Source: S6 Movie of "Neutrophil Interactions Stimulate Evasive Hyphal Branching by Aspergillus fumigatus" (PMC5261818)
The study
The authors grow the mould Aspergillus fumigatus in microfluidic channels that guide single hyphae, add human immune cells, and film how fungus and cells affect each other. Obstacles built into some channels make hyphae branch at chosen places without neutrophils.

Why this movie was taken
Conidia were grown overnight into hyphae, which passed crescent-shaped "tip-trap" obstacles that make them branch; human neutrophils were then added. The staggered layout puts hyphae with different numbers of earlier branchings side by side: once in the top channel, several times in the bottom three. Round widenings are "swarming chambers". Green: EGFP in the hyphal cytoplasm, used by the authors as a readout of whether the hypha is intact. Blue: neutrophils stained with Hoechst (DNA). Grey: transmitted light. 10x lens, 37°C. Printed clock 0 to 70 min, 15 frames (about 5 min apart if evenly spaced). Scale bar 100 µm. The neutrophil donor is not stated for this movie.

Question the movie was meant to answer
What happens to hyphae with different branching histories when neutrophils are present, and does it differ between channels?

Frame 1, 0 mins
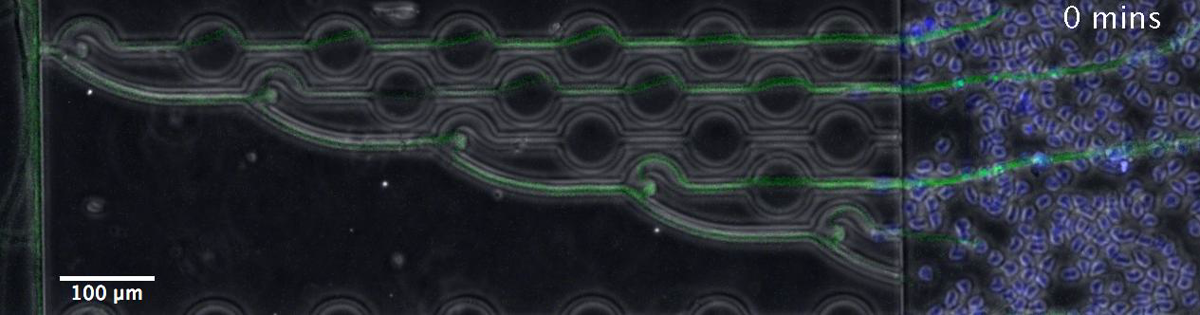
The system pairs a filamentous fungus with the phagocytes that normally contain it. *Aspergillus fumigatus* extends by secreting membrane and wall material at its tips. When a tip is blocked, as in these traps, growth resumes from a new branch, so each successive channel here carries a hypha with one more branching behind it. Septa with closable pores divide the hyphae, so damage can be confined to one compartment. Cytoplasmic EGFP should persist while a compartment is intact and vanish if it leaks or dies. Neutrophils cannot engulf anything this long; from other work, they recognise wall glucans, attach, release oxidants and granule proteins, and recruit others by swarming. The experiment asks whether branching history changes how hyphae fare under that attack.

At the start, EGFP is continuous along most of the network, so the hyphae look intact. Hyphae from the top, second and fourth channels have grown into the neutrophil compartment, the second and fourth much further than the top. The third channel shows no EGFP beyond its trap, and only a faint, short filament emerges from the fifth. Most neutrophils are rounded and dispersed, but Hoechst-stained nuclei already lie along the exposed hyphae and at channel mouths, so contact has begun while the chambers remain almost neutrophil-free.

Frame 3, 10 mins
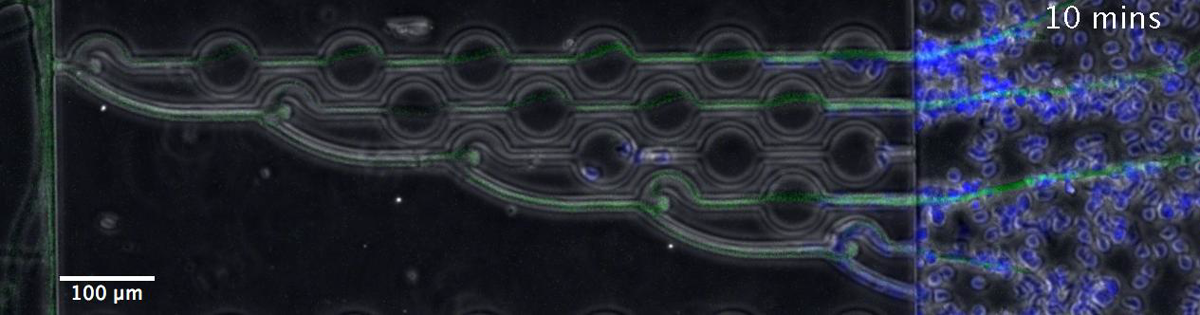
The neutrophils move from scattered contact to collective recruitment. By 10 min their Hoechst-stained nuclei crowd into a dense mass at the mouths of the top two channels, bridging both hyphae, while cells along the fourth hypha remain sparser and the area between is thinned. Local gathering this fast suggests swarming, in which clustered neutrophils release leukotriene B4 that draws in others (other work, PMC7372224).

Neutrophils also invade the channels, lining the top hypha back past its last chamber and surrounding the trap in the fifth. In the third, which shows no hypha beyond its trap, the leading cells advance about 200 µm in 5 min. Crawling neutrophils reach about 30 µm/min in other work (PMC10309577), so flow through this open channel may carry them as well as any fungal attractant. In the authors' first movie neutrophils also enter channels that hold no hypha.

The hyphae stay intact and growing under this first contact: EGFP is continuous, the top tip advances at roughly 5 µm/min and the fifth at about 4 µm/min. Just behind its tip, where neutrophils cling, the top hypha puts out a short side branch that is first visible at 5 min and about 30 µm long by 10 min. Neutrophil contact may have induced it, though ordinary branching would look the same.

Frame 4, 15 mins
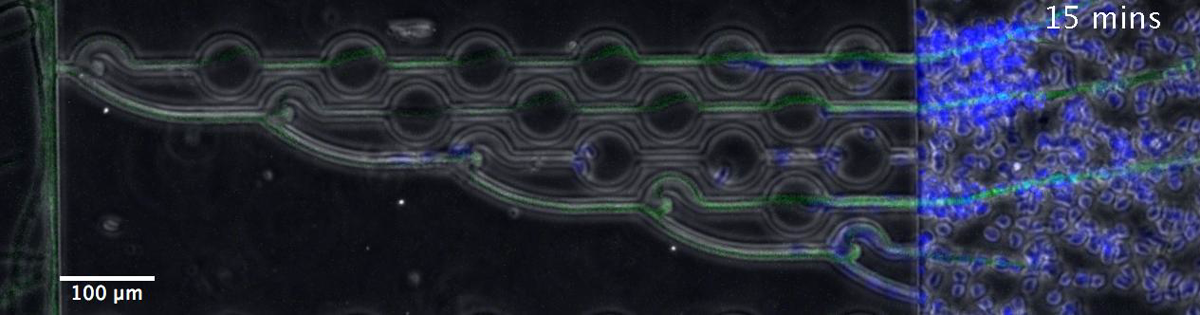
The swarm at the mouths of the top two channels consolidates: neutrophils fill most of the gap between the two hyphae, their nuclei merging into a near-continuous mass. It ends abruptly along the second hypha, leaving a bare EGFP-positive stretch beyond, so contact with the wall alone does not explain where cells gather. A local relay of attractant probably adds to it, although the channel-edge wall may also collect migrating cells. Between the second and fourth hyphae, more neutrophils are now elongated and clustered, as expected of polarised, migrating cells.

In the third channel, neutrophils reach the trap and pass onto the hypha feeding it, the front having advanced about 200 µm again in 5 min. That keeps guidance by fungal products possible, but the speed is high for crawling alone and leaves room for flow through the open channel. Others line the hypha upstream of the fifth trap.

Neutrophils now seem to check growth before they break the hypha. The fifth filament keeps its EGFP beneath attached nuclei, but its tip adds only about 6 µm after gaining 17 to 19 µm in each earlier interval, and the new side branch of the top hypha stops lengthening. EGFP remains continuous throughout: recruitment is outpacing visible killing.

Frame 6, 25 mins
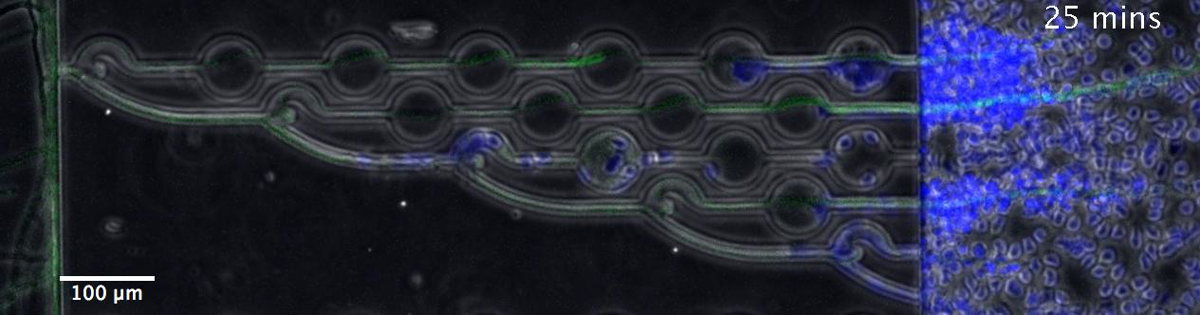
The hyphae now begin to fail, compartment by compartment. Between 20 and 25 min the top hypha loses most EGFP outward from the third chamber back from the neutrophil compartment, while the signal just upstream brightens and ends abruptly. The gap starts about 140 µm behind the nearest neutrophils, so masking cannot explain it. The loss is deepest beside this boundary, while the exposed part among the neutrophils still keeps a quarter to two thirds of its signal. Cytoplasm probably drains outward through a breach, and a septal pore plugged by Woronin bodies, which limit bleeding after injury in this species (PMC5345055), probably protects what lies behind.

The fourth hypha dims by 20 min, as neutrophils mass along it and its exposed part swings 20 to 25 µm sideways, probably pushed or pulled by them. A swarm then thickens at its mouth by 25 min; leaked contents may help recruit it.

Between 20 and 25 min EGFP also falls together in the third trap, the branch feeding the fourth channel, the fifth trap and the fifth filament. All of these lie at or beyond the third trap, where neutrophils are packed, so one breach there could have drained them. A faint diffuse EGFP haze in the chamber just outside that trap fits leaked cytoplasm, though it is weak and seen only at 25 min.

The second hypha stays bright inside the largest swarm, so neither neutrophil density nor branching count alone predicts failure so far.

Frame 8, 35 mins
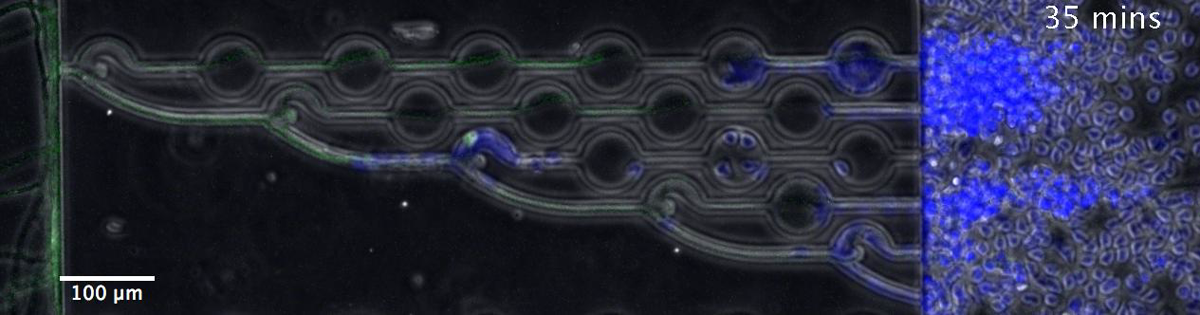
The second hypha now fails, so its brightness at 25 min reflected delay rather than lasting resistance. By 30 min it has lost most EGFP along its exposed length, including the stretch beyond the main swarm, and nearly all back past the last chamber, ahead of the neutrophils in that channel. Such an abrupt, joined loss fits cytoplasm draining from connected compartments after a breach. Weaker EGFP persists upstream, and the top hypha's boundary holds, consistent with septal plugging. The exposed hyphae fall close to background by 35 min.

The swarms tighten into sharper-edged clusters, and the one on the fourth hypha separates into two. Continuing recruitment and neutrophil–neutrophil adhesion probably drive this, even as hyphal EGFP disappears.

Neutrophils stay packed around the third trap, with some now entering the branch that feeds the fourth channel. Upstream of them the feeding hypha brightens up to their front, as if cytoplasm were collecting behind a seal. A rounded EGFP-positive body about 13 µm across appears in the trap at 35 min. It lies nearly 20 µm off the path the hypha had taken and is also refractile in transmitted light, so a droplet of extruded cytoplasm or a neutrophil carrying fungal material is more likely than surviving hypha.

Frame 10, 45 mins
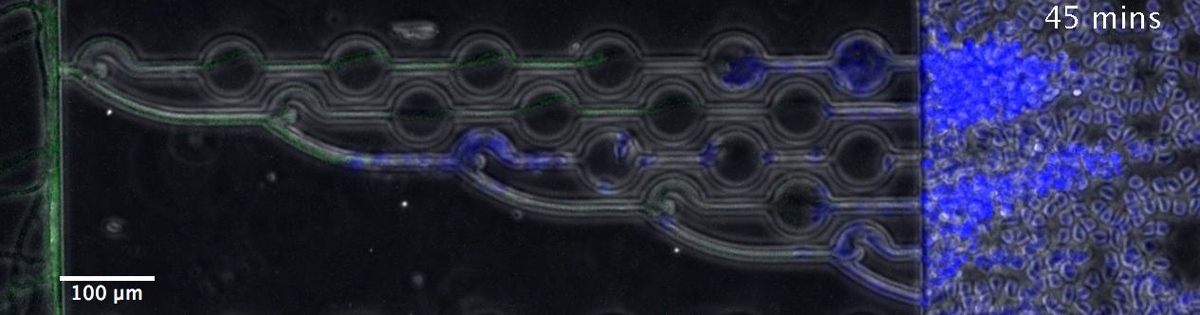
The attack has reached a holding phase: new hyphal failure is now rare, and the surviving cytoplasm stays where it was sealed. EGFP in the top hypha still ends in the third chamber back from the neutrophil compartment, as it has since 25 min. The second hypha keeps its weak upstream signal. The feeder to the third trap keeps EGFP up to the neutrophil front, which has almost stopped. Steady boundaries over this time favour plugged septa over slow leakage. The faint remnant between the third and fourth traps, by contrast, is still fading slowly.

The rounded EGFP-positive body in the third trap is gone by 40 min, so it was transient. A droplet of extruded cytoplasm that dispersed, or a loaded neutrophil that moved away, fits this better than a lasting piece of hypha.

Neutrophils still travel through the third channel, and the group of four in one chamber has dispersed. The upper swarm compacts, while the two clusters on the fourth hypha rejoin and the outer one shifts roughly 30 µm toward the upper swarm. Adhesion and pulling between cells, perhaps dragging a now limp hypha, could explain this, as could attraction between swarms.

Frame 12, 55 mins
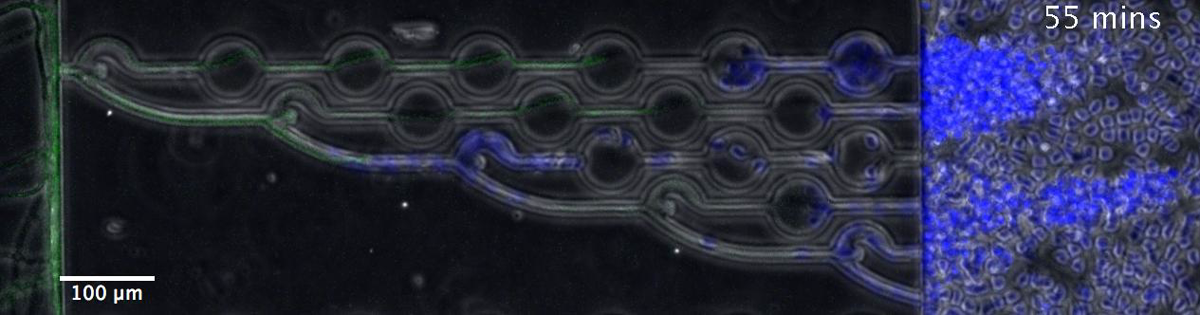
The neutrophils keep reorganising on hypha that no longer contains visible EGFP, so swarming has outlasted loss of the cytoplasm. The outer cluster on the fourth hypha extends about 60 µm outward by 55 min. Cells had already attached beyond it at 50 min, along a thin straight line that is probably the emptied hypha. Exposed wall glucans and signals from neutrophils could sustain this without a living target. Meanwhile the cluster at that channel's mouth loosens and the two separate again, so the rejoining I noted at 45 min was transient. Neutrophils may be leaving the inner cluster for the outer one, but individual paths cannot be followed here. The upper swarm stays compact.

More neutrophils occupy the third channel's chambers. On the feeding hypha the main front stays in place, but by 55 min at least one neutrophil has moved roughly 15 to 20 µm upstream of it, alongside cytoplasm that is still intact. EGFP boundaries there and in the top and second hyphae hold, further supporting plugged septa. Whether these sealed compartments can regrow remains untested.

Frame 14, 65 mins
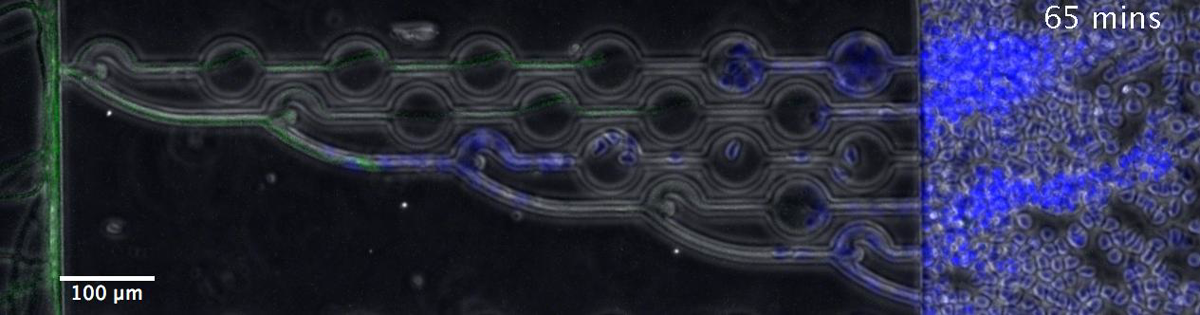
The sealed end of the hypha feeding the third trap becomes active while neutrophils sit on it. Its EGFP signal rises by more than half by 60 min into a short, swollen, intense end, and by 65 min that end has lengthened by about 10 µm toward the trap, tapering as it goes. Cytoplasm gathering behind a plugged septum would explain the swelling; the lengthening suggests a new tip may be forming there, although slow leakage into the emptied hypha is not excluded. The neutrophils that reached this stretch by 55 min have barely moved further upstream, so they have not breached it so far. The parent mycelium behind the channels also shows EGFP about twice as bright at its edge as at the start, so the colony behind the lost branches appears alive.

On the fourth hypha, the outer cluster splits by 60 min. By 65 min its inner part has joined the mouth swarm, with a narrow bridge of cells to the outer part, so neutrophils still exchange between clusters or pull on one another. Fewer remain in the third channel's outer chambers, so that occupancy was mostly traffic. The top and second boundaries hold.

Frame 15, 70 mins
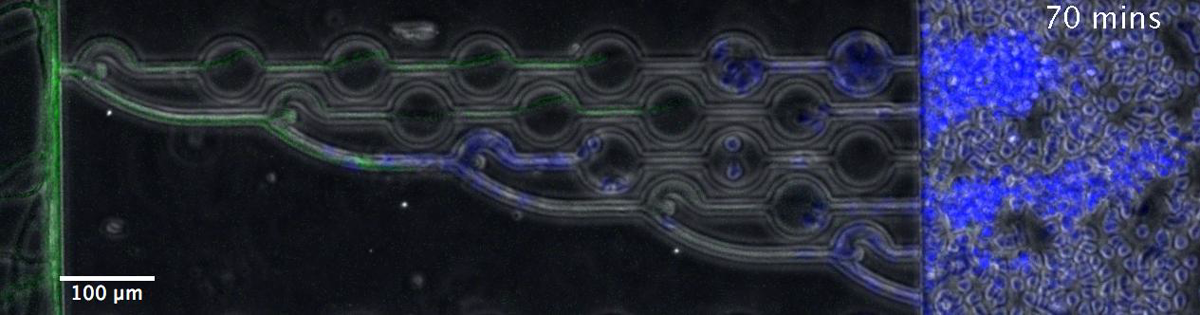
The sealed end feeding the third trap now extends as a thin EGFP-positive process about 30 µm further toward the trap, among the neutrophils packed there. Its base stays as intense as at 65 min once the overall brightening of this frame is allowed for. The advance, about 6 µm/min, is close to that of the growing tips at the start, and it follows a swelling and a shorter extension. Regrowth from the sealed compartment is therefore the likelier reading. The process follows the path of the emptied hypha, however, so cytoplasm seeping past the plug cannot be ruled out.

The neutrophils on the fourth hypha pull back into one mass: the narrow bridge seen at 65 min is now a broad band joining the mouth swarm to the outer part. Having merged and split repeatedly, these clusters look loosely bound, probably by short-range attraction and adhesion. The upper swarm, by contrast, has kept nearly the same area since 45 min.

The top and second boundaries still hold. By the end, every originally exposed hypha has lost visible EGFP, but the top two keep long sealed stretches while the fourth and fifth keep almost none. That fits greater vulnerability after repeated branching, but time of failure did not follow branching number, the later branches have less hypha between trap and neutrophils, and both are fed through the third trap that neutrophils overran.

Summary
*Aspergillus* hyphae form a connected network divided by septa, and neutrophils attack it from outside because they cannot engulf it. At 0 min, EGFP ran through most of the network and neutrophils were only starting to attach. Over the first 10 min the top and fifth tips still grew and the top hypha put out a short side branch. By 10–15 min neutrophils had swarmed over the top two hyphae at the channel mouths and travelled through the third channel, which held no visible hypha, to its trap. Growth slowed in the fifth tip and side branch before any visible damage. The fourth hypha dimmed from 20 min; by 25 min the top hypha had lost most EGFP inside its outer channel, and the third trap, fifth trap and fifth filament had failed together. The second followed by 30 min. These losses reached past the nearest neutrophils in the top two channels, so leakage from breached, connected compartments is likely. By 35–40 min no exposed hypha kept clear EGFP. Signal persisted behind stable boundaries in the top and second hyphae, probably sealed by plugged septa. The sealed end feeding the third trap swelled at 60 min and extended about 40 µm by 70 min, probably regrowing. Swarms outlasted the cytoplasm: the upper one shrank by about a fifth from 30 to 45 min and then held, while those on the fourth hypha repeatedly merged and split.

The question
Partly answered. Every hypha exposed to neutrophils lost EGFP, but the extent differed between channels. The 35, 55 and 70 min frames show long EGFP-positive stretches in the top two hyphae (roughly 580 and 400 µm), while the repeatedly branched fourth and fifth kept almost none. This fits greater vulnerability after more branching. However, failure did not follow branching order: the top hypha failed before the second. Three features confound the comparison. Later branches had less hypha between trap and neutrophils. The fifth hypha was dimmer from the start, and the authors report that sequential branching thins and slows hyphae. Neutrophils also overran the third trap, and everything fed through it lost EGFP between 20 and 25 min, so the fourth and fifth are not independent. The third channel had no hypha beyond its trap to compare. This is one connected network without a neutrophil-free control, and EGFP loss does not itself prove death.

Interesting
1. The top hypha's EGFP boundary held from 25 to 70 min, well upstream of the nearest neutrophils, and the sealed end at the third trap's feeder appeared to grow out again after 60 min. Septal plugging could spare the colony at the cost of its outer compartments and leave points for regrowth; I am fairly confident of sealing, moderately of regrowth, less so of the mechanism. Compare Woronin-body mutants, label septa and growing tips, and film beyond 70 min.

2. Neutrophils crossed the third channel at about 40 µm/min and gathered at its trap by 15 min. The trap may release a guiding signal, but that speed exceeds usual crawling (up to 30 µm/min, PMC10309577), so flow or confined wandering may contribute; guidance is only a possibility. Track cells and beads in identical channels with and without hyphae, and block candidate chemoattractant receptors. Severing hypha at the trap would test whether attack there drains later branches.

3. Swarms on the fourth hypha kept reorganising after EGFP loss, while the upper swarm stayed compact. Residual wall glucans, neutrophil signals or pulling on limp hypha could sustain this; the fourth hypha did swing 20 to 25 µm as neutrophils massed on it. The persistence is clear, the cause uncertain. Mask glucans, block leukotriene B4 or integrins after EGFP loss, and track sparsely labelled neutrophils alongside a wall dye.

